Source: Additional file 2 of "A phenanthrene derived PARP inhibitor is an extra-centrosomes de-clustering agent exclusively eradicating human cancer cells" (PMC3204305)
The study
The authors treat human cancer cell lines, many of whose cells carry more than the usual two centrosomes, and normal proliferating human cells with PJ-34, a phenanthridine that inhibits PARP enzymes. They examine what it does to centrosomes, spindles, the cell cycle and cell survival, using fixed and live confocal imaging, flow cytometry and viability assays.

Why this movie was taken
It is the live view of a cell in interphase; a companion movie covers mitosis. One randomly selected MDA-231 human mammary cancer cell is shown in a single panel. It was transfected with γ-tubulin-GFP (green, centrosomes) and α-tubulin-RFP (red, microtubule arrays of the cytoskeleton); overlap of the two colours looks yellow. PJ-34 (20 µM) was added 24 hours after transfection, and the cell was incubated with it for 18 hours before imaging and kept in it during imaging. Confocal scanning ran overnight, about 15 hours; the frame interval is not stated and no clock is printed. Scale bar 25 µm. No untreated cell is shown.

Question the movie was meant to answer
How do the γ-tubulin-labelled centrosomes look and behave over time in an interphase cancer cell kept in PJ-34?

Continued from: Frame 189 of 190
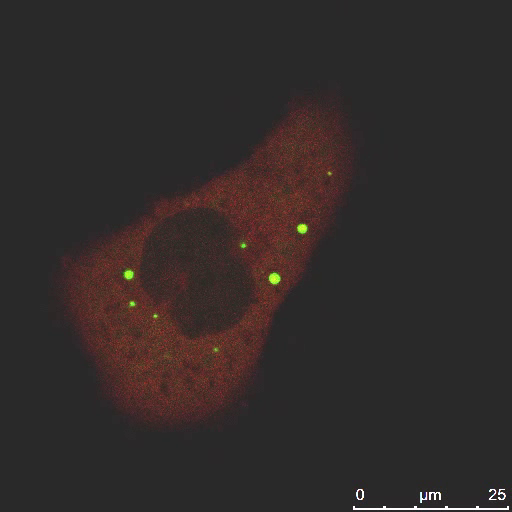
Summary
Centrosomes normally nucleate microtubules through γ-tubulin, while motors and links hold them near the nucleus. This MDA-231 cell, already 18 hours in PJ-34, instead starts with about a dozen scattered γ-tubulin-GFP bodies, several irregular and up to 3 µm across. Times assume evenly spaced frames. Within about 10 minutes two touching bodies part at the nuclear indentation. Between 1.7 and 2.7 hours several move along or toward the nucleus without fusing, one by a single jump of about 4.5 µm. Local joining follows: one pair at the indentation by about 4.7 hours, another toward the narrow end, in contact by about 8.4 hours and one body by about 8.9. Neither comes apart afterwards, and the pair already joined across the nucleus also persists. All three become compact and round, about 1.5 to 2 µm across, while smaller foci keep travelling and passing through focus. The last frames show about eight bodies in the plane, still not gathered at one centre. Motors, cytoplasmic flow and adhesion are plausible drivers but were not tested. The nucleus stays intact for about 15 hours.

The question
Partly. In this interphase cell, γ-tubulin bodies are numerous, unequal and dispersed (frame 1). They move separately, and some part (frames 1 to 8, 60 to 63) while others join lastingly (frames 57 to 60, 105 to 113). They end as three round bodies plus several small foci (frames 149 to 189). In other work, cultured cancer lines with extra centrosomes keep them in one cluster beside the nucleus in interphase, and PJ-34 loosened such clusters in mouse neuroblastoma cells (PMC4260758); the scatter here fits that. The movie itself shows no progressive scattering, clear fragmentation or lasting disappearance that focal loss cannot explain. The dispersal was present from the start, and with one cell, no untreated control and no view before the drug, it cannot be assigned to PJ-34. Nor does γ-tubulin alone prove that each body is a centrosome.

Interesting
1. Irregular γ-tubulin bodies join and become round (frames 1, 50, 107 to 189). The focal plane moved higher around frames 71 to 77, so earlier and later shapes are not strictly comparable, but rounding continued afterwards in a steadier plane: the body joined at frame 107 went from about 1.6 times as long as wide to nearly round over about 4 hours. This could mean liquid-like coalescence, tight packing or aggregation of overexpressed protein. In cells without centrioles, pericentriolar proteins can cluster by themselves (PMC9307276). I am fairly confident of the rounding, unsure of the cause, because saturated signal can hide lobes and fading shrinks apparent size. Test with centrin or CEP152 labelling, photobleaching recovery, endogenously tagged γ-tubulin and z-stacks, with and without PJ-34.

2. Large bodies mostly keep their places from about frame 50, two of them beside the nucleus, while small foci travel 3 to 6 µm, sometimes following the nuclear edge (frames 42 to 50, 77 to 149). This could reflect tethering, or simply greater drag on larger bodies. Confidence is moderate, because focus changes hide tracks. Test with 3D tracking and inhibition of dynein, which scatters interphase clusters in neuroblastoma cells (PMC4260758), or disruption of nucleus-cytoskeleton links.

3. α-Tubulin-RFP stays diffuse, with no resolvable asters at even the largest bodies. They may nucleate poorly, or soluble tagged tubulin may mask the microtubules. Confidence in the appearance is high, in inactivity low. Test with EB1 comets or regrowth after cold treatment, comparing treated and untreated cells.

